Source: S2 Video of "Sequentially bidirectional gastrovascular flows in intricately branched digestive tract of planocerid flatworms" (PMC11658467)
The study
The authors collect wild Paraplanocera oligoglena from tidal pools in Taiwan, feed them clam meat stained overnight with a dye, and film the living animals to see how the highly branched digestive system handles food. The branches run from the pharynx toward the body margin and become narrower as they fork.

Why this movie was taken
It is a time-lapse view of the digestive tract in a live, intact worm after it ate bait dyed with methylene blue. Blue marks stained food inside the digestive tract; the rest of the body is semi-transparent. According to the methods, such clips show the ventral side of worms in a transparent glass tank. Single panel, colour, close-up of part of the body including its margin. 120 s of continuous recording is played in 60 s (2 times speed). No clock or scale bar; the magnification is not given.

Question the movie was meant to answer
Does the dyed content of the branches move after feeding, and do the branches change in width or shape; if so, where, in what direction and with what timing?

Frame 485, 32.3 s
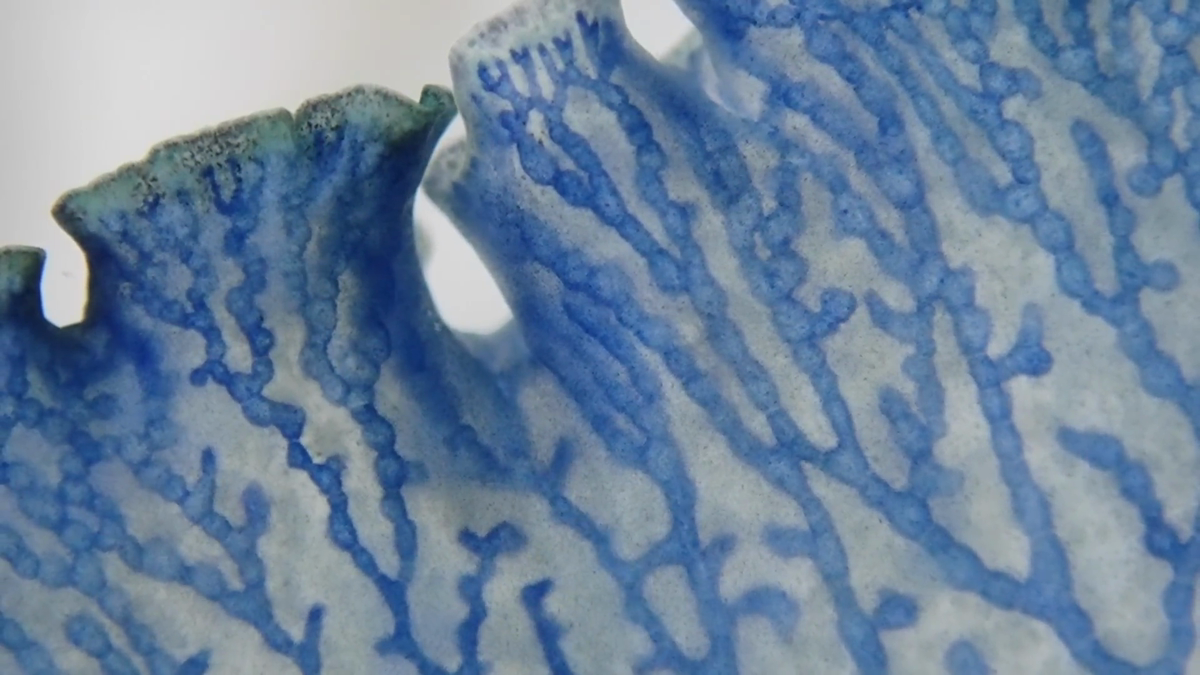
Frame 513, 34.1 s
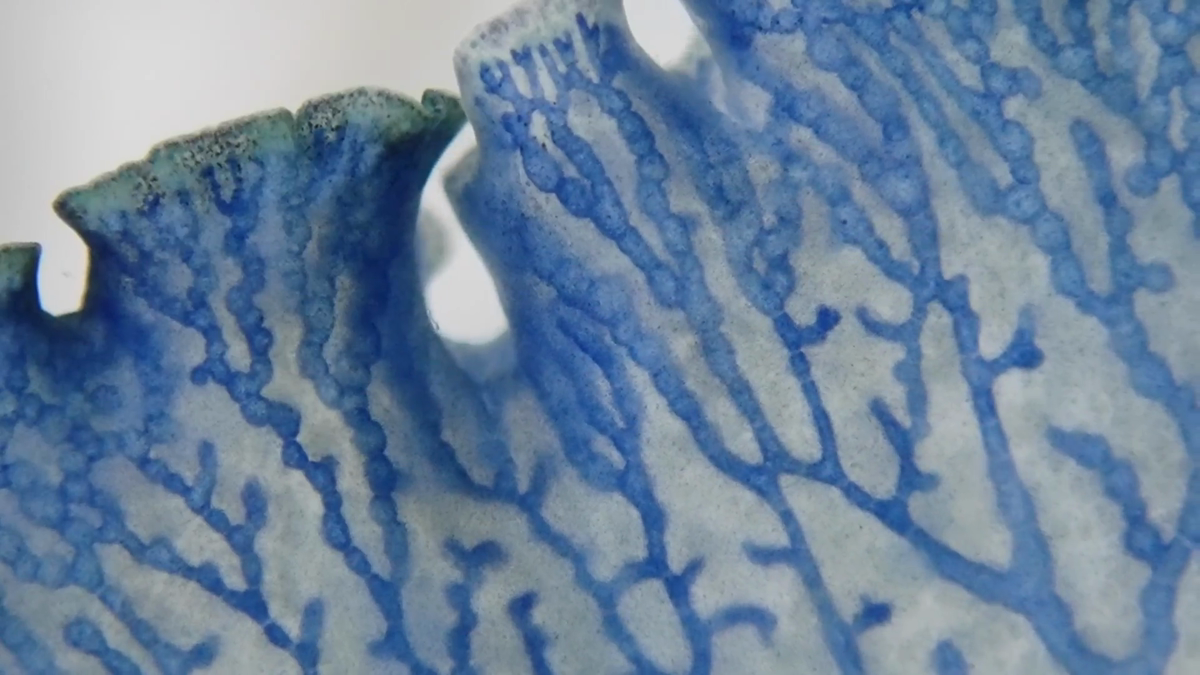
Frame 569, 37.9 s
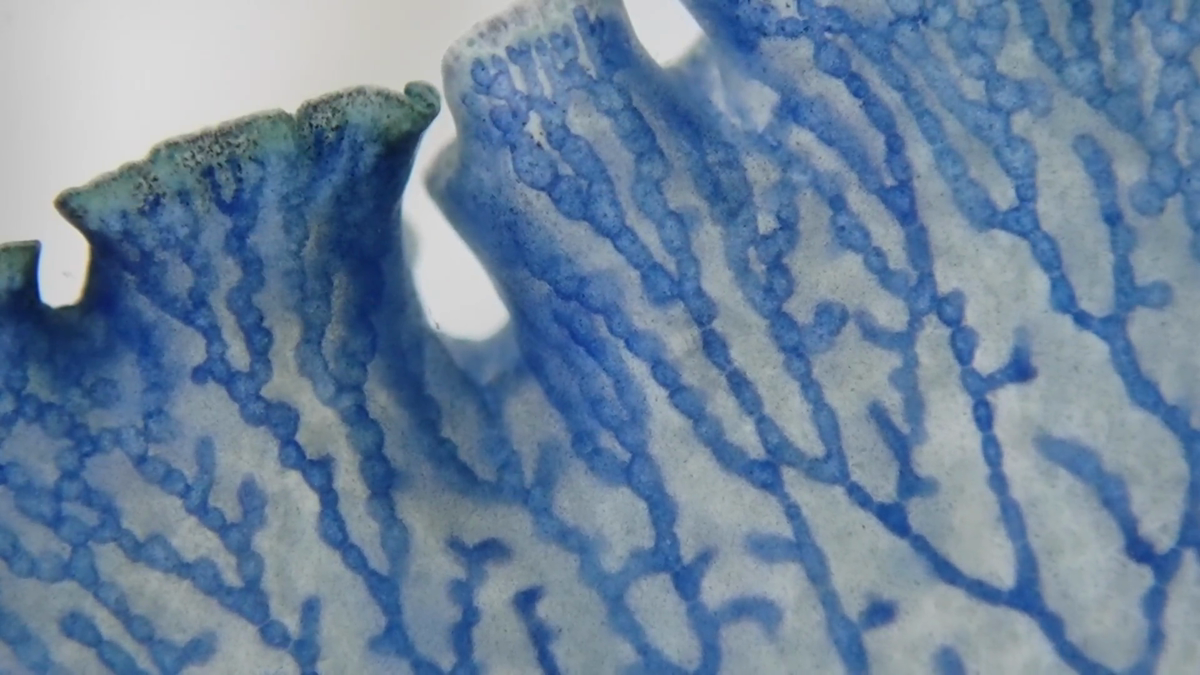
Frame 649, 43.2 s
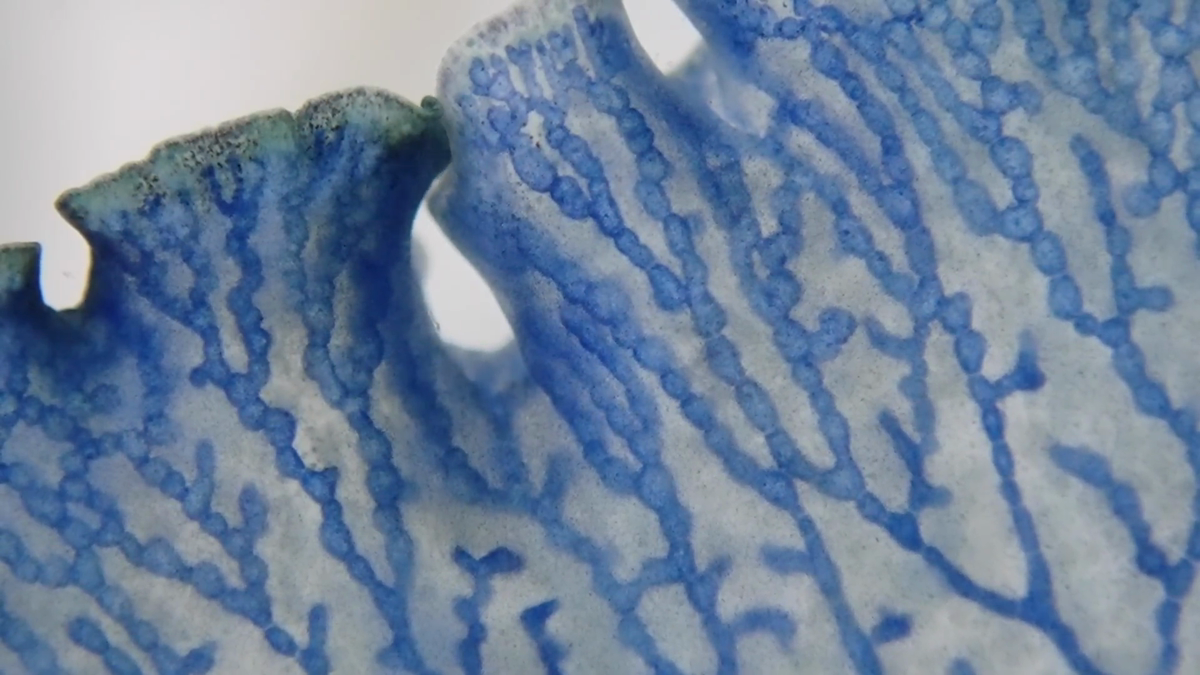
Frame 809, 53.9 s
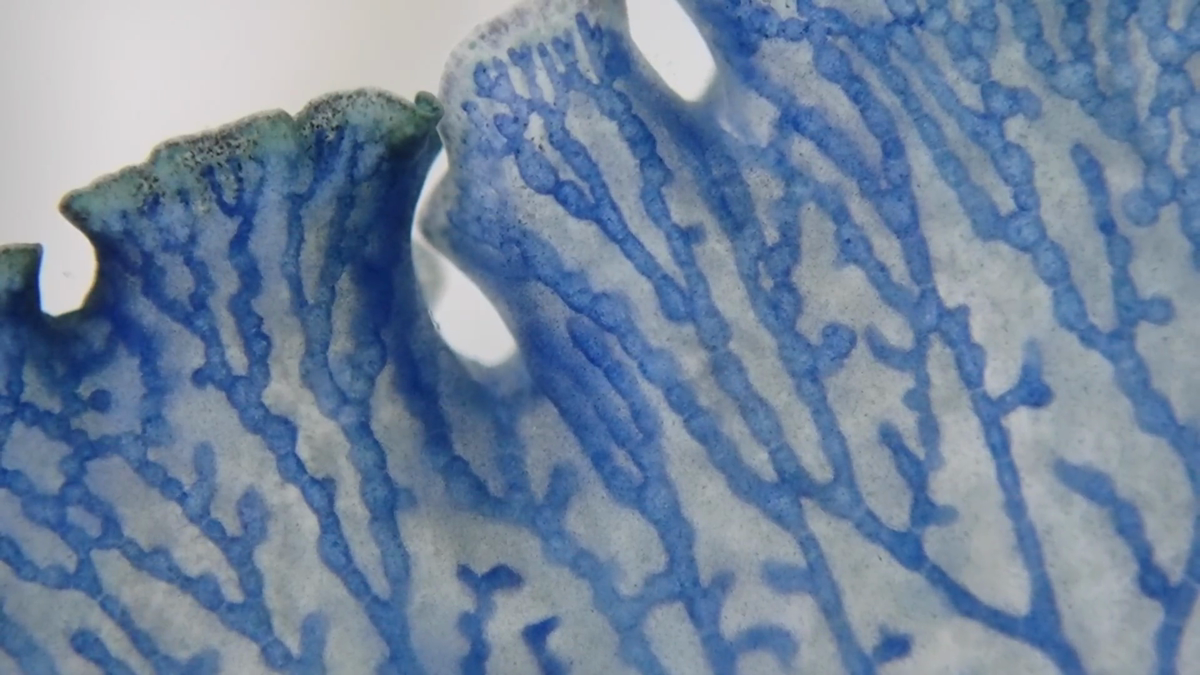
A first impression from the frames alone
Inward squeezes are recruited trunk by trunk across the body, in the same order twice. Seen in frames: narrowing starts under the pigmented fold at about 28-31 s, reaches the trunk below the gap at 32-33 s, the long trunk and deep junction at 34-36 s, and the next trunk by 38 s. A similar order recurs: mesh at 53 s, trunk below the gap at 55 s, lobe chains at 57-58 s, long trunk at 58-61 s and its far neighbour at 59-61 s. Inference: lateral coordination crosses separate branches, possibly through a submuscular nerve plexus, muscle coupling or pressure passed through the common intestine. A wave sweeping sideways along the margin would let regions empty in turn instead of competing for the central lumen.

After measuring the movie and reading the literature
Gut squeezes sweep sideways from branch to branch
In one close-up of a fed, living polyclad flatworm, two of four squeezes of the branched gut spread sideways to neighbouring branches over about 6 seconds in a similar but not identical order.

A fed polyclad has to empty dozens of gut branches into one central chamber. The source paper shows squeezes running inward and then outward along a single path. The question here is whether neighbouring branches are timed relative to each other.

What decides the mechanism was not tested: no cut, cooling or nerve block exists, and connections outside the field are unknown. The result is a timing pattern.

That pattern is present in two of four squeezes in this clip. After stabilising the tissue, I measured seven branches. All seven narrow in both events, and onset moves from left to right: about 31 s at the pigmented fold, 33 s below the gap, 34-35 s in the long trunk, 37 s beyond it; then about 54, 56, 59 and 60 s from the left chain rightward in the second event. Position predicts onset in each (rho 0.89 and 0.90, p about 0.01), width agrees, and branch order is similar between events (rho 0.77). The two widening waves, measured identically, run chiefly from the deep side outward, so the method does not create the sideways delay.

The first reader's account needs correcting. The order is not the same twice: the first event starts at the fold and spreads both ways, the second starts further left. The first event is not all inward: two branches, probably three, narrow from their deep ends outward. A third squeeze, at 77-82 s, stays on the left near fold trunks that were still narrow, and an early one has no sideways order.

The wider movie S1 gives partial support. Sectors round the pharynx are recruited in turn in some time windows, in opposite directions at different times, and no order remains when the clip is pooled. Widening there is sector-ordered too, so the contrast with radial refilling does not hold in general. A shifting start site fits better than a fixed direction.

The route is open. Outward-running branches suggest shared confluences. Distal-first starts in the second event ask for another link: loops, muscle, nerve or pressure. Only that event resolves both speeds, 1.05 s per 100 half-pixels along and 1.52 across. Tissue shifts accompany both events; a shift at 70 s brought no squeeze, which weakens body-wall movement as the cause without excluding it.

The paper gives no timing between neighbouring branches; a reviewer asked and was not answered. Searches found nothing closer. Both movies may show one animal. Mapping every branch over several cycles would test it.

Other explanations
(1) Pure spread along the gut network, through joints in or outside the field, about 25%. For: outward-running branches in E1; loops in text and frames. Against: distal-first starts in successive E2 trunks; but distal loops could do this, so not excluded.
(2) Body-wall contraction squeezing branches or moving tissue, about 10%. For: the right part shifted sideways by about 10 half-px at 30-35 s and again at 55-58 s, i.e. in both events; the left notch changed at about 29 s. Against: a field-wide shift at 70 s had no squeeze; darkening is sharp and branch by branch. My areal-strain test was spoiled by tracking drift, so this rival is weakened, not excluded.
(3) Independent trunks that look ordered by chance, about 8%. For: only two ordered events of four; order differs at the left; S1 direction varies and vanishes when pooled. Against: p about 0.01 in each event, E1-E2 rho 0.77.
(4) Focus, lighting or registration artefact, about 2%. Against: steady background, width and darkness agree, waves visible unprocessed.

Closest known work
PMC11658467 (opened; the only paper opened, and the nearest): same worm, movie and peristalsis. It times successive orders along one path. Left as new: timing between neighbouring trunks, and branches narrowing in opposite directions in one event.
Not opened, openings seen in searches only: PMC4659590 and PMC4567339 (hydroid Podocoryna carnea, gastrovascular flow and nutrient distribution in a branched network; different animal, no sideways squeeze order in the opening); PMC8675931 (gastric slow waves entrained through coupled cells; one organ, not separate branches); PMC11903454 (origins of peristaltic waves in chick gut, latent rhythm suppressed; a single gut).
Newman and Cannon 2003 and Marfenin and Dementyev 2024 are known here only as cited by the source. Seven searches found no side-to-side ordering in a flatworm gut, but they match titles and abstracts of open papers only.

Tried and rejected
Single plane fit to all onsets: R2 only 0.44-0.46, so branch ranks were used. Plane for E1 right half: no better than a constant. Mean brightness: mixes width and tissue movement. Areal strain as body-wall test: dominated by tracking drift at the right edge. Fixed left-to-right direction as an animal-wide rule: rejected by S1. Strictly inward squeezes: rejected for E1. Sideways squeezing versus radial refilling as a general contrast: seen in S2, not upheld in S1.

